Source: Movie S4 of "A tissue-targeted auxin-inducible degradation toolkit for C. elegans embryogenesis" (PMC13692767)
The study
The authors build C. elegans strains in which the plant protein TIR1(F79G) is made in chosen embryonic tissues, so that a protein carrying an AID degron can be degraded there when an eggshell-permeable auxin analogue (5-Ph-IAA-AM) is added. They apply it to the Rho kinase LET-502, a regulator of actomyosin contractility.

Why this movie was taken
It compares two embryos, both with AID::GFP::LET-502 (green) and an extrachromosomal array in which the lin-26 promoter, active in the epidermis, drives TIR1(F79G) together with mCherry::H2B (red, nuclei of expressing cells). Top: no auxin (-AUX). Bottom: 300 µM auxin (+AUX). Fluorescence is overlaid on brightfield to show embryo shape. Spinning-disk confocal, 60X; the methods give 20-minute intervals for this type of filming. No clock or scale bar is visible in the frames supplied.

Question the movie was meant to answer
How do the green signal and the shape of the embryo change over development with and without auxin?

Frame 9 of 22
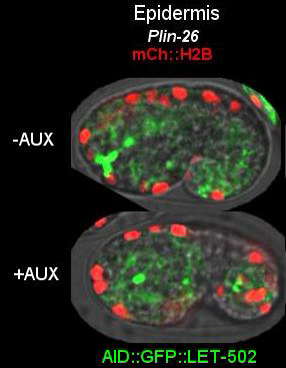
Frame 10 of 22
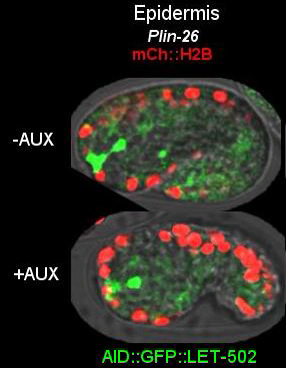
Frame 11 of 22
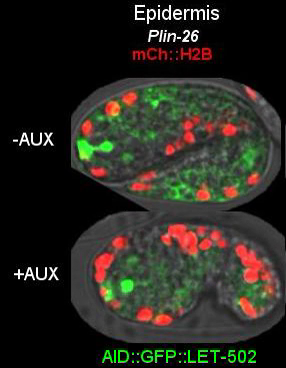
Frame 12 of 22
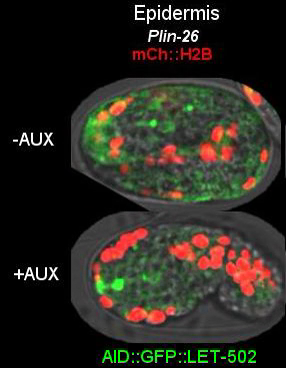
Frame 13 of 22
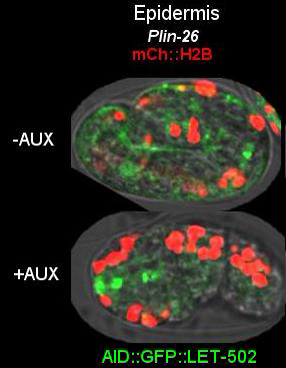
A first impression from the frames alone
The deep LET-502 focus travels toward the mouth and then locks in place, although the epidermis fails to lengthen the body. Seen: the bright deep focus shifts steadily toward the anterior tip between frames 9 and 12, by roughly a tenth of the eggshell length. A tip signal is clear from frame 10, and the gap between the two narrows slightly. From frame 12 to 22 the focus hardly moves. The untreated head shows a tip patch and a deeper focus joined by a strand in frames 9-11, also shifting forward. Established: the pharynx primordium links to the mouth through arcade cells and is drawn forward, with contraction proposed as a late step. Inference: LET-502 may concentrate apically where pharynx and arcade cells contract, and this local pulling may not need epidermal kinase or elongation. The notes record the foci but not this movement and stop. A roll could contribute, but an approach followed by ten stationary frames favours a developmental movement.

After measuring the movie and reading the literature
Front gut spot docks without body lengthening
In three worm embryos, two of them with Rho kinase strongly reduced, a bright Rho-kinase spot thought to mark the front of the developing throat moves up to the mouth, and in the two reduced embryos, which stay short, it then parks there.

The front of the worm's gut must reach the mouth while the embryo changes shape. The question is whether a bright deep LET-502 spot travels to the mouth and stops in an embryo whose epidermis cannot lengthen the body, and whether LET-502 does the pulling.

The key test in this embryo is inconclusive. The spot shifts 21 px forward in frames 9-13 and then stays within about 1.3 px (SD) to frame 22, without stage drift. But the mouth patch moves with it, and the gap goes only from 19.4 to 17.3 px against a later scatter of 2 px. The outline and nuclei also change between frames 9 and 10, so roll, plane change or a head-wide shift probably contributes. Shift and stop are confirmed, 1 of 1; approach is not, 0 of 1.

Movie S3 is clearer. There the same kind of spot leads a midline chain, and the paper assigns this core signal to pharynx and intestine. From frame 8 to 13 it moves 45 px in the control, 43 in let-502(RNAi) and 42 in gfp(RNAi), close to a fifth of the eggshell, and the gap to the mouth patch narrows in 3 of 3 embryos. Chain spacing grows from about 20 to 31 px in let-502(RNAi), so the front stretches. In 2 of 2 short RNAi embryos the spot then holds still.

The best explanation, about 80% likely, is the known extension and linkage of the pharynx to the mouth, with LET-502 marking the apical midline. The cells and the force are untested. Kelley et al., the nearest paper opened, place linkage between comma and 1.5-fold and report an attachment-dependent ingression that still forms after let-502(RNAi). Kunz et al. describe arcade cells constricting at the mouth.

The reader's view that docking need not await full elongation is supported by two RNAi embryos. The view that LET-502 contraction drives it is not: depletion leaves the distance unchanged, and the authors find pharynx degradation harmless. Neither excludes it. RNAi leaves LET-502 at these foci, each condition shows one embryo, and the S3 panels may be stage-aligned. Plin-26 is also listed in anterior arcade cells, so this degradation is not purely epidermal.

The paper reports where LET-502 sits, but the text read does not describe movement. Main figure images and Supplement 2 were not seen. What remains new is modest: tracking the spot and its similar travel in two depleted embryos. Needed are 3D tracking with an apical marker and removal of LET-502 from pharynx and arcade cells.

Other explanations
1. Roll, plane change or a head-wide shift explains the S4 movement. For: tip and focus move together, the outline steps, nuclei rearrange. Against as a full account: gap shortening in 3 of 3 S3 embryos and chain stretching. It probably contributes to the S4 shift; about 15% as its main cause.
2. LET-502-driven contraction of pharynx or arcade cells pulls the focus forward (the reader's proposal). For: LET-502 is concentrated there, and arcade cells constrict apically (Kunz et al.). Against: same distance in 2 of 2 depleted embryos; pharynx degradation harmless by lethality and larval form. Pcest-17 is not listed in arcade cells, so that test does not cover them. About 10% as a force needed at normal level; not excluded.
3. A dying cell or debris. Against: held position, recurrence in 3 of 3 S3 embryos within a midline chain. About 2%.
4. Amphid dendrite tips. Against: single, deep and midline, part of the chain. About 3%.
These are judgements and overlap, since 1 and 2 may act alongside the best explanation.

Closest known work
Nearest: PMC4395870 (Kelley et al. 2015, passages opened): the pharynx links to mouth and epidermis between comma and 1.5-fold, citing Sulston 1983 and Portereiko and Mango 2001; mec-8; sym-4 embryos with let-502(RNAi) still form the ingression ascribed to pharyngeal attachment, which stops deepening when elongation arrests. Same: attachment precedes and survives loss of let-502-driven elongation. Differs: ingression depth in mutants; no LET-502 foci tracked in the passages read. It also states that extension of the pharynx requires epidermal elongation, which limits my claim to the early docking step.
PMC7900421 (Kunz et al. 2021, passages opened): mouth and arcade cells polarise and constrict apically and join the pharynx, followed with PAR-6. Same place and stage; different marker, and no let-502 test in the passages read.
PMC3764189 (Rasmussen et al. 2013, passages opened): summarises front-pharynx linkage by reorientation of cell axes; its own work is on the pharynx-valve end.
PMC6400498 (Fan et al. 2019, passages opened): amphid dendrite tips towed to the sensory depression; different structure.
Portereiko and Mango 2001 was not opened; known here only through Kelley et al.
Left as new: tracking of the LET-502 focus itself, and its similar travel (42-45 px) in two depleted embryos and one control.

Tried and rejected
S4 gap narrowing as proof of approach: rejected, within +/- 2 px. Stage drift: excluded, panel shifts no more than 0.2 px. Focus brightness comparison in S4: rejected, near display saturation. Automatic body edge in gfp(RNAi): rejected, pinned to the crop limit. Automatic S3 tip centroids: rough in frame 8, missing or scattered in late RNAi frames. Timing agreement in S3: down-weighted, panels may be stage-aligned. Failure of the RNAi embryos to lengthen was judged by eye, not measured. Whether S3 fluorescence is a projection is not stated in what I read. Movies S1 and S2 as controls: wrong protein; only S2 frames were viewed.

